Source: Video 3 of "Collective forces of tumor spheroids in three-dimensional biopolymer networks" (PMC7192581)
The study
The authors embed multicellular tumor spheroids, and tissue samples from patients' breast tumors, in 3D collagen gels. They film them and develop a way to estimate the mechanical forces that such cell aggregates exert on the surrounding matrix.

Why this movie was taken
It is an example of the raw image data used by the assay. One spheroid, generated from 7,500 cells of the human glioblastoma line U87, sits in a 1.2 mg/ml collagen gel. Brightfield, single panel, no fluorescence; the plane is the equatorial plane of the spheroid. The large dark object is the spheroid. Polystyrene beads 1 µm across were mixed into the collagen as fiducial markers, so that movement of the gel can be tracked. Filming starts after about 1 h of gel polymerization. Images were taken with a 5x objective every 5 min for about 12 h at 37 °C and 5% CO2. Clock at upper left (H:MM:SS); scale bar 150 µm.

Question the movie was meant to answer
Do the spheroid, its edge and the surrounding bead-filled gel change over time, and if the gel moves, in what direction and how far from the spheroid?

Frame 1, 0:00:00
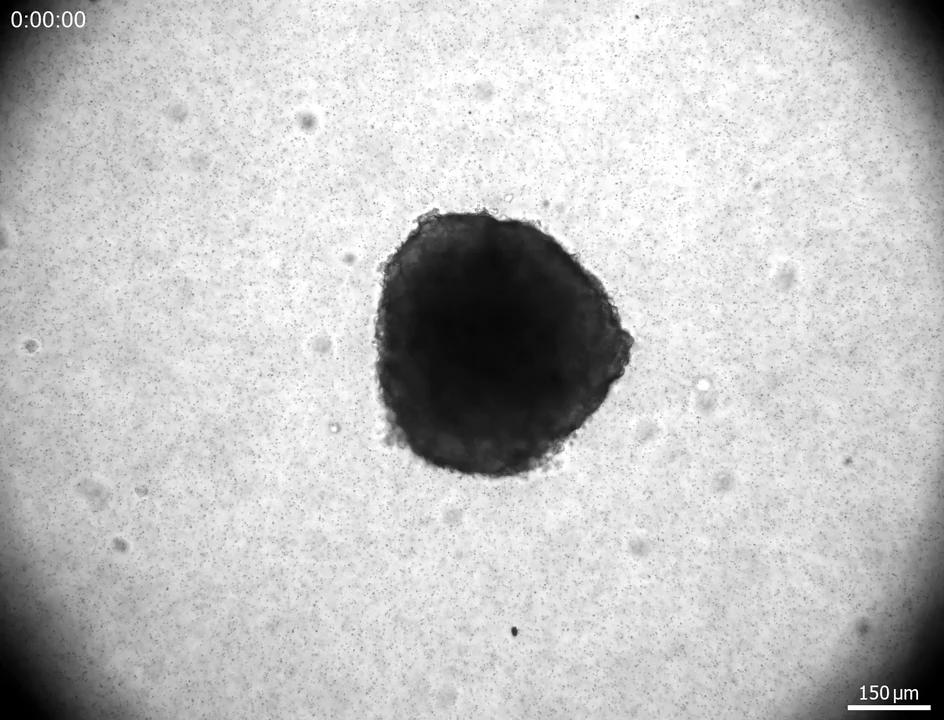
About 7,500 U87 glioblastoma cells have been grown into one cohesive spheroid, held together by cell-cell adhesions, and now sit in a soft network of collagen I fibrils. In other work, cells at such a surface extend protrusions, grip fibrils through integrins and pull with actomyosin. Because neighbours are mechanically coupled, their pulls add up, and the fibrous network, which stiffens under stretch and buckles under compression, carries the load far out. The experiment asks whether this collective traction draws the gel inward, and how far away; the 1 µm beads trapped among the fibrils report the gel's displacement.

At this starting point the cells are packed too densely for light to pass, so the aggregate, roughly 455–480 µm across, looks nearly opaque. It is not a perfect sphere: one flank comes to a blunt corner, probably a remnant of how it assembled. Small rounded cells stud the rim, some only loosely attached, but no long protrusions or invading strands reach into the collagen at this resolution. The beads are scattered fairly evenly up to the spheroid's edge, with no obvious aligned or compacted collar, so this frame serves as the reference state. It cannot show force itself, and any pulling during the hour of polymerization would go unrecorded.

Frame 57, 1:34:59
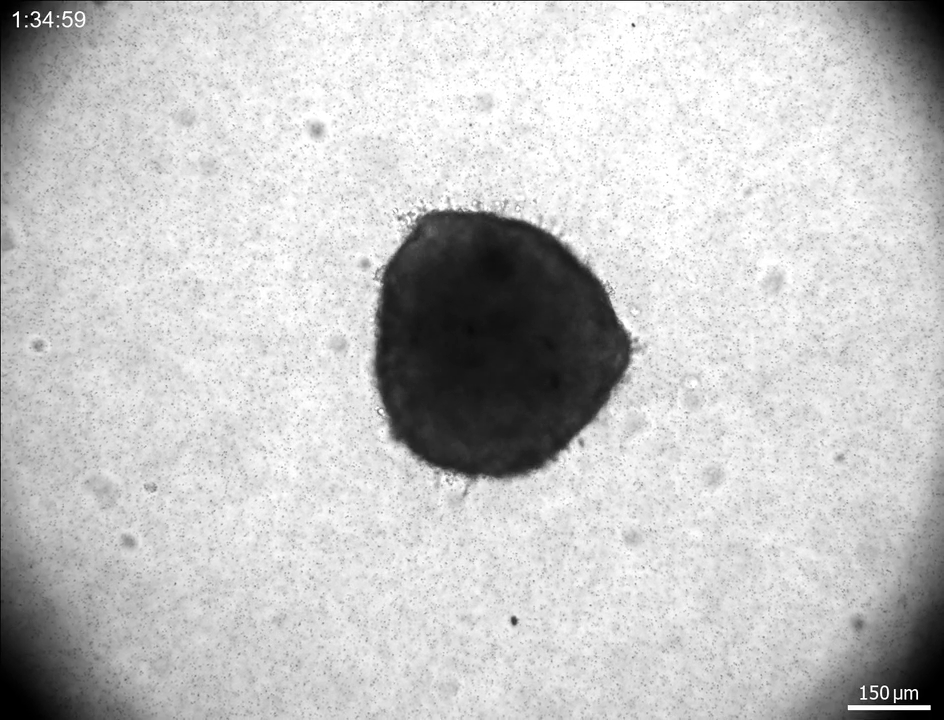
The spheroid has begun hauling the collagen network inward from all sides. Gel carrying the beads converges on it from every direction: about 25 µm within 200 µm of the surface, roughly 20 µm some 280 µm from the edge, and still about 13–15 µm beyond 500 µm. Motion in opposite directions on opposite flanks rules out stage drift. The approach is fastest at 20–40 min (about 18 µm/h at 250 µm) and then eases to about 13 µm/h, so traction is established early rather than in one abrupt contraction. The slow decay fits load carried far along collagen fibrils, probably drawn in by integrin-anchored, actomyosin-contracting surface cells.

The spheroid does not shrink; it widens by about 10 µm, so the cells gather matrix rather than collapse inward and drag it along. Loose clusters on the rim flatten or merge into a smoother surface, and from about 45–60 min short spikes and small refractile bodies project 20–35 µm outward, most densely along one flank. These are probably protrusions and blebbing edge cells gripping fibrils; no invading strands are visible yet. On the sparser flank a solitary refractile body, probably a motile cell, changes shape as it travels about 100 µm through the gel to the rim between 0:40 and 1:15, far faster than the gel itself.

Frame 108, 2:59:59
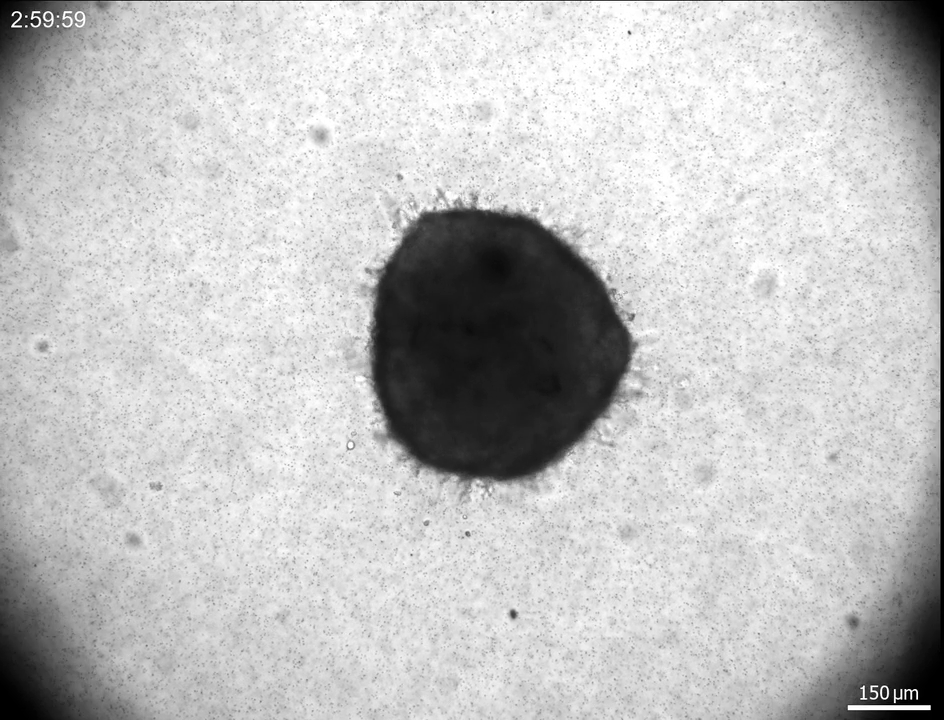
The spheroid keeps winding in collagen as its surface cells switch on almost all the way around. Gel still converges from every side: over these 85 min it moves about 15 µm within 200 µm of the edge, 14 µm at ~250 µm and 9–11 µm beyond 500 µm. Its speed at ~250 µm has dropped by about a quarter, from some 13–14 to 10 µm/h. Known stiffening of stretched collagen could slow displacement without any loss of force, so this need not mean weaker traction.

The aggregate widens by another 10 µm or so while gel moves the other way, strengthening the view that cells gather matrix rather than collapse. Protrusions lengthen first along the already spiky flank, then appear on the opposite side and around the blunt corner; the longest now reach about 40–55 µm. These are probably cells elongating along fibrils under tension, an early step toward invasion, though their bases still join the mass. The solitary refractile body that had reached the sparser flank leaves the rim from about 1:45 and moves outward some 50–60 µm until about 2:25, alternating between two-lobed and compact shapes against the gel's inward flow, then rounds up and stalls. It is probably a motile cell, and since it came from the gel it is not evidence of a cell escaping the spheroid.

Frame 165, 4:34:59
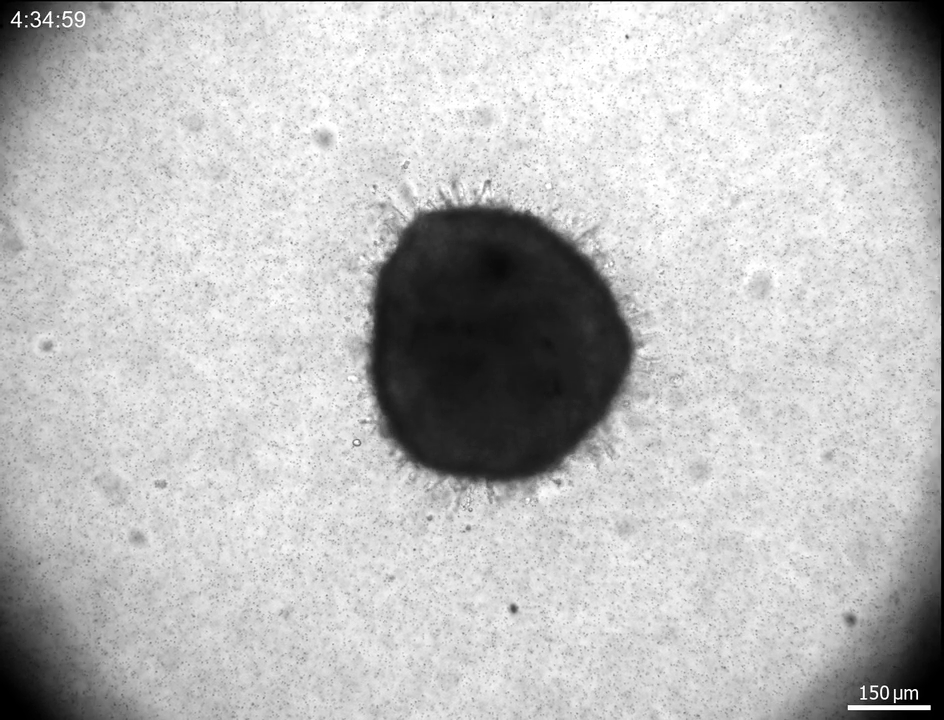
The spheroid is still reeling collagen in, but more slowly, while its surface cells push outward along the same axis. Over these 95 min, the gel approaches by roughly 10–11 µm between 125 and 300 µm from the edge and 7–8 µm at ~600 µm, about 6–7 µm/h at 250 µm against 10 before. The gel never recoils, so earlier displacement is kept, either because cells hold the tension or because the network is lastingly remodelled; in other work cell traction deforms collagen irreversibly (PMC5635002). The slowing could reflect stiffening fibrils resisting further pull, though traction nearing a plateau would look similar.

Radial protrusions now ring almost the whole rim, filling in the once sparse flank above the blunt corner and reaching about 45–60 µm. They lengthen against the inward gel flow, so they are actively extending, probably along tensed fibrils, and remain attached at their bases. The stalled refractile body stays rounded and is carried inward by about 10 µm, much like the gel around it, so it no longer crawls. The aggregate widens by about 10 µm, mostly on its flatter flanks, so its blunt corner stands out less, probably through cell rearrangement and spreading.

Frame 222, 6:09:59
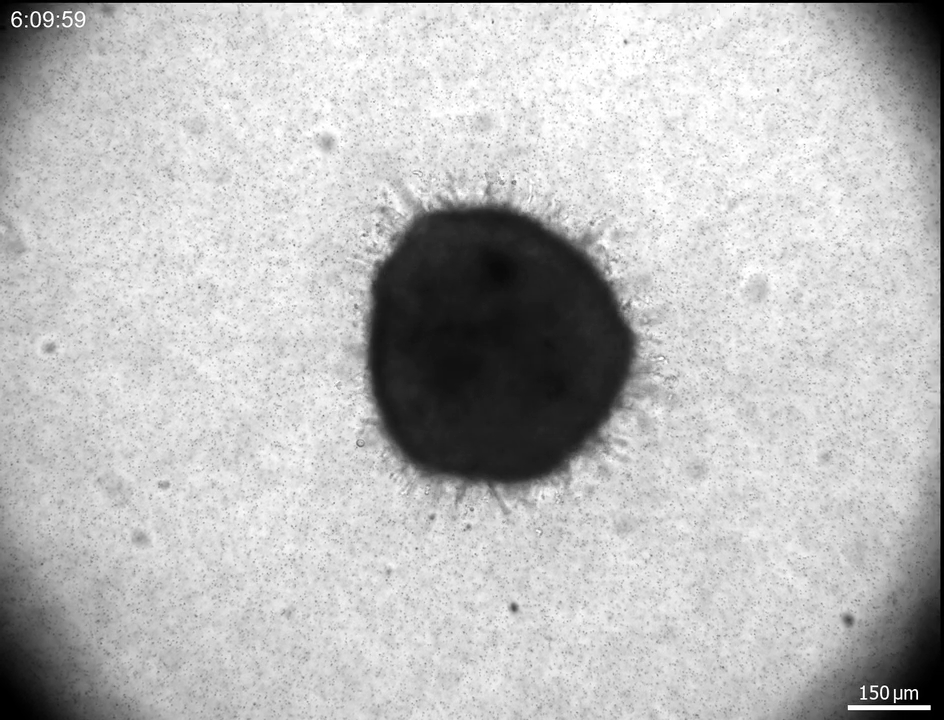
The spheroid keeps tightening the collagen at a falling rate, while more of its surface cells extend into the gel. Allowing for slight frame drift, the gel approaches by about 6 µm at ~250 µm from the edge and 5 µm near 600 µm, less than in the previous interval. The round refractile body just off the rim is carried in by about 7 µm, like a passive tracer. No recoil appears, so the earlier displacement is held, by sustained tension or by lasting remodelling; stiffening matrix and levelling traction still cannot be separated.

The protrusive fringe thickens, especially beside and below the blunt corner, with many tips now 50–75 µm out. Their bases remain anchored in the mass, so these are probably elongating cells pulling on fibrils and preparing to invade, with no clear detachment yet. The body does not contract; it widens by a further 6–7 µm as edge cells spread. The corner can still be made out, but it now projects only about half as far beyond its neighbouring flanks as at the start, because those flanks have filled out rather than because the corner has been pulled in.

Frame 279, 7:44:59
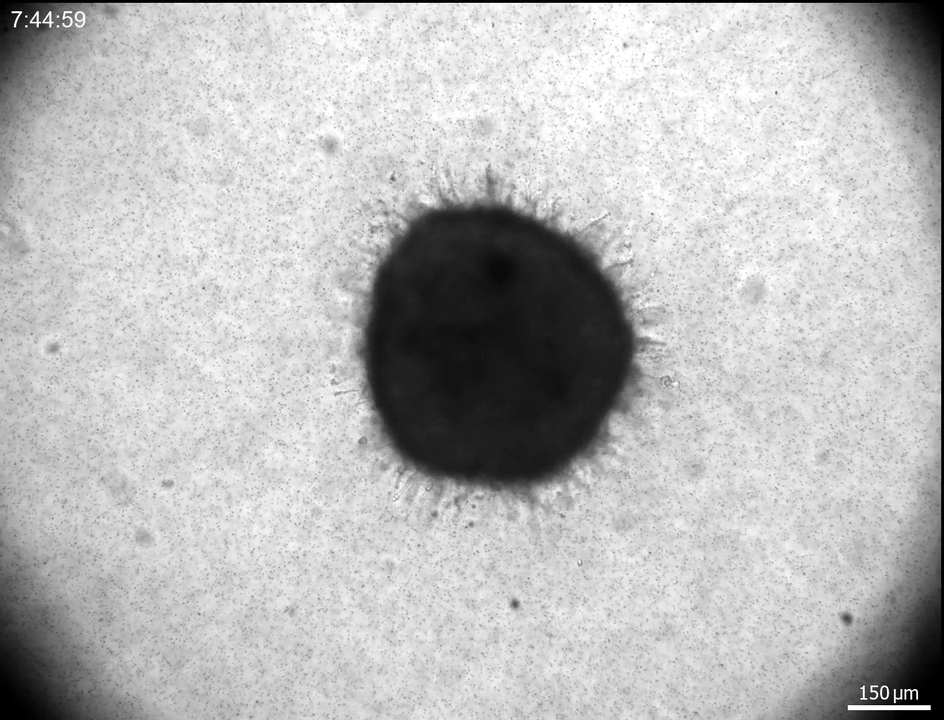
The spheroid still winds in collagen, but the inward speed has stopped falling clearly, at about 4 µm/h. After allowing for slight drift, the gel approaches from all sides by about 5–8 µm at ~250 µm from the edge and 4–6 µm near 600 µm, close to the previous interval. With no recoil, the earlier displacement is kept and slowly added to, by sustained pull, lasting remodelling of the fibrils, or both. Stiffening fibrils and near-steady traction would both look like this.

At the rim, individual cells turn over their grip rather than only lengthening. One long process beside the upper flank shortens or leaves focus by about 6:55, while a slender spindle on the flank above the blunt corner becomes distinct and reaches roughly 60–70 µm. On the opposite, sparser flank, a thin process appears from about 7:00, with small refractile bodies beside its tip, reaching ~60 µm. These are probably glioma cells extending, pulling and retracting along tensed fibrils. Most bases stay joined to the mass, so detachment is not evident, and the spheroid widens by a further 6 µm or so.

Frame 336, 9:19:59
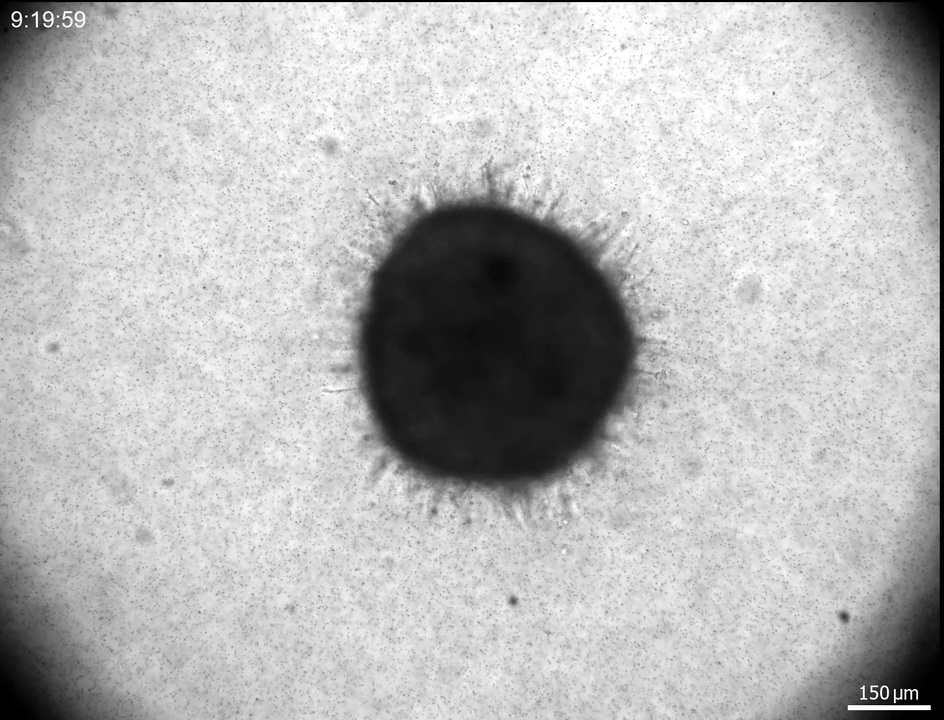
The spheroid still pulls collagen inward, now slowly; after about 8:00 the gel ~250 µm out moves at only some 2 µm/h. Allowing for slight drift, it approaches by roughly 3–6 µm at ~250 µm from the edge and 2–4 µm near 600 µm. Nearer in, the round body beside the sparser flank moves gradually inward by about 10 µm. Without recoil the displacement is maintained, though sustained tension, lasting remodelling, stiffening matrix and levelling traction remain indistinguishable.

Meanwhile the surface cells expand their outward front. The flank opposite the blunt corner advances a few micrometres and its margin softens, widening the aggregate by roughly 10 µm along that axis while gel moves the other way, so cells are probably spreading into the collagen rather than being squeezed. The thin process there persists, and its tip moves outward by about another 20 µm. Radial processes multiply on both upper flanks, many tips now 70–90 µm out, while the slender spindle noted earlier loses distinctness by about 8:15, which could be retraction or loss of focus. Most processes still join the mass, suggesting early, anchored invasion without clear detachment.

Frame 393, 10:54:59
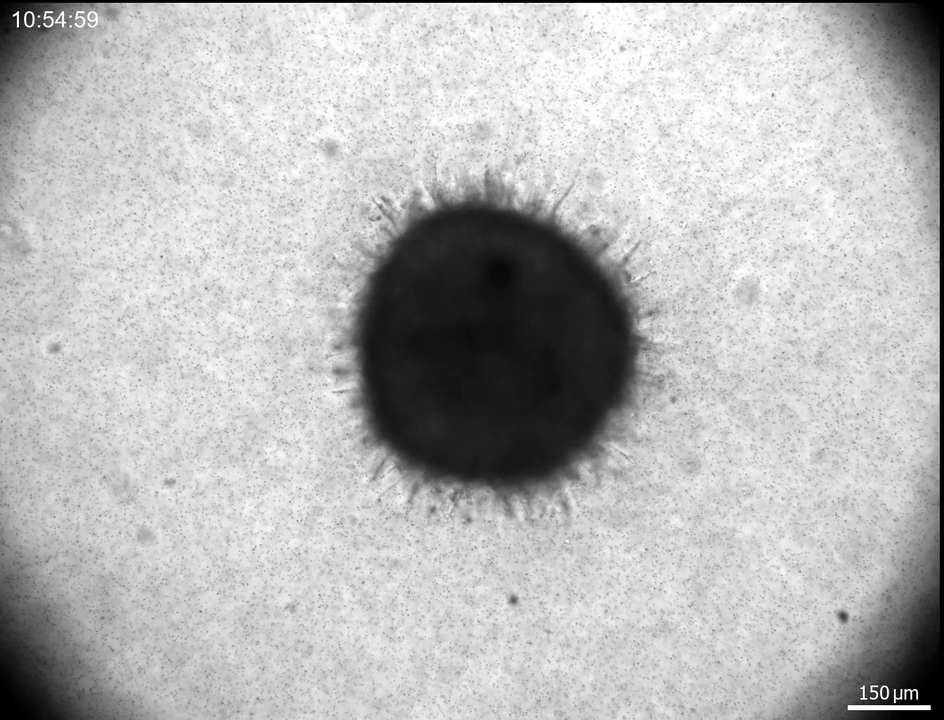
The collagen stays drawn in around the spheroid and comes in only a little more. Allowing for slight drift, the gel still approaches from all sides by about 3 µm at ~250 µm from the edge and 2–3 µm at ~600 µm, a steady creep of about 2 µm/h. No recoil follows even as some protrusions give way, so either other cells keep the load or the network has been lastingly reshaped. Stiffened matrix or levelling traction would both fit the slow pace.

The rim cells keep exchanging their grips. On the flank opposite the blunt corner, the thin process holds its length until about 9:55, then its tip draws back roughly 25 µm by 10:55, most of it by 10:20 and far faster than the gel moves, while several shorter, thicker processes fill in beside it. On the upper flank nearer the corner, a straight spindle already outlined by about 9:40 lengthens from some 50 to 70 µm and persists. These are probably glioma cells elongating and retracting along tensed fibrils, with many sharing the load so that one retraction costs little. Most processes remain joined to the mass, and clear detachment is still not evident.

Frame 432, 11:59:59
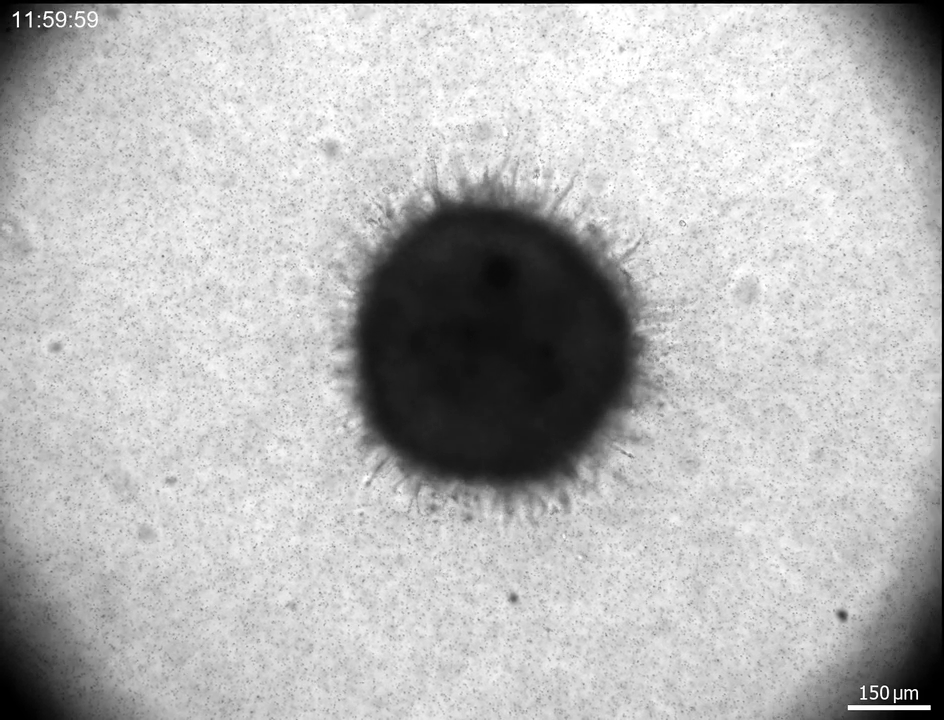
The spheroid ends the film with the collagen still drawn in, and the network goes on shortening only slowly. Gel on all flanks shifts inward by about 2 µm after allowing for drift, and nothing recoils. The pace, about 2 µm/h, has hardly changed since 8:00, so this is slow creep rather than a complete stop. In total the gel has come in by about 68 µm at ~250 µm from the edge and 50 µm near 600 µm. This fits near-balance between cell traction and matrix resistance, not relaxation; stiffened fibrils, a traction plateau or slow remodelling would all produce it.

The rim remains active. On the upper flank the fringe lengthens slightly, to about 80–90 µm. Beside the blunt corner, a few thick processes give way from about 11:25 to a denser set of fine radial ones, while the thin process on the opposite flank loses distinctness, through retraction or loss of focus. The spindle nearer the corner persists. Probably many cells share the load as grips turn over. The body does not contract, and no cell clearly detaches, so invasion remains anchored.

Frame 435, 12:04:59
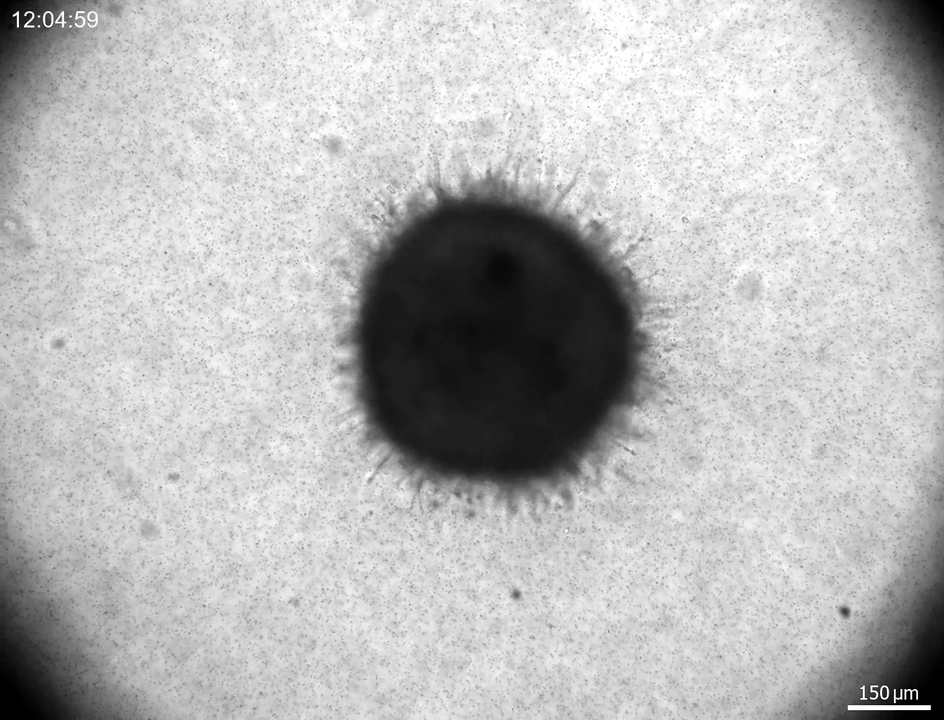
The spheroid and its gel do not visibly change over these last five minutes; the collagen stays drawn in, presumably still held by the cells. The aggregate and the embedded features on all its flanks shift together by about 8 µm in one direction, which is stage or sample drift: traction would make opposite flanks converge. Once that shared shift is removed, the gel moves inward by no more than about 0.3 µm and does not recoil. That is expected, because at the recent rate it would move only about 0.2 µm in five minutes.

The radial processes, including the spindle on the upper flank and the dense fringe beside the blunt corner, keep their positions and lengths, with their bases still joined to the mass. The turnover of grips I described therefore probably plays out over tens of minutes, while many anchored cells share the load at any moment. Five minutes of stillness cannot tell a traction plateau from stiffened matrix.

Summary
U87 glioblastoma cells form a cohesive spheroid that pulls together on a collagen network, probably through integrin grip and actomyosin contraction. At 0:00 the rim carries rounded cells without long processes. By 1:35 the gel is converging from all sides while short processes appear, and by 3:00 about half of the final displacement is reached. Inward speed at ~250 µm from the edge peaks near 18 µm/h at 20–40 min, falls to about 4 µm/h by 6:00 and creeps at about 2 µm/h from 8:00 to the end; some 85% of the movement is done by 7:45. The gel never visibly recoils. Held tension or lasting remodelling could keep it drawn in, and stiffening fibrils or levelling traction could explain the slowing.

Meanwhile rim cells extend radially, with short, patchy processes at 3:00 growing into a nearly complete fringe, many 70–90 µm long, by 9:20–12:00. Individual processes come and go but most stay anchored, so invasion remains early. The body widens throughout, from about 455 to 510–520 µm mean diameter, and the blunt corner loses half its prominence by about 6:10 as the flanks beside it fill out.

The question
Yes, all three change. The spheroid broadens and rounds, its edge grows a radial fringe, and the gel moves inward toward it from every direction, nearly equally. Between 0:00 and 12:05 the bead-filled gel approaches by about 68 µm at ~250 µm from the edge, 63 µm at ~350 µm and 50 µm near 600 µm. Frames 0:00 and 3:00 show the fast phase, 7:45 to 12:05 the slow one; convergence from opposite flanks excludes drift as the main cause. Movement extends to the field's margins, so its outer limit is not seen, and within about 100 µm of the rim the fringe hides the beads later on. The movie does not measure force, and it has no cell-free gel beside it. In the companion film of an A172 spheroid (Video 2), the gel ~250 µm out comes in by about 21 µm by 1:30, pauses until about 4:30, then resumes to nearly 60 µm by the end. A steadily slowing pull is therefore not universal here.

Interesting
1. Displacement falls only by about a quarter between ~300 and ~600 µm, whereas a linear elastic gel around a sphere should lose about 60% (inverse-square decay). Fibrils probably transmit tension over long range. Moderately sure, since only one plane is seen and gel boundaries matter. Test: 3D bead tracking at several collagen concentrations and in a linear gel.

2. The spheroid widens by roughly 14% and rounds up while gel moves inward. Cells may spread outward, divide, or flatten the aggregate. The A172 spheroid widens only 1–2% and grows few long processes yet draws its gel in almost as far, so neither widening nor a long fringe seems needed for the pull. Other glioblastoma spheroids, treated with an inhibitor that makes them swell, also expand while collagen moves inward, ascribed to surface tension, cell–matrix interactions and fluid flow in the gel (PMC11069407). Direction is fairly certain; the amount is less so, because a defocused fringe blurs the edge. Test: confocal volume with labelled nuclei, with and without division blockers or myosin inhibition.

3. Single processes shorten or vanish (about 6:55, 8:15, 10:00) without visible gel recoil. Many cells may share the load, or the matrix may be permanently remodelled, as cell traction does to collagen in other work (PMC5635002, PMC6472805). Low to moderate confidence, as focus loss can mimic retraction. Test: membrane-labelled imaging, laser cutting of single processes, then relaxing all cells to measure recoil.

4. One solitary refractile body travels through the gel to the rim (0:40–1:15, about 3 µm/min), leaves again until about 2:25, then rounds up and is carried inward with the gel. It is probably a motile cell that stopped; its identity is unknown. Test: labelled U87 cells.

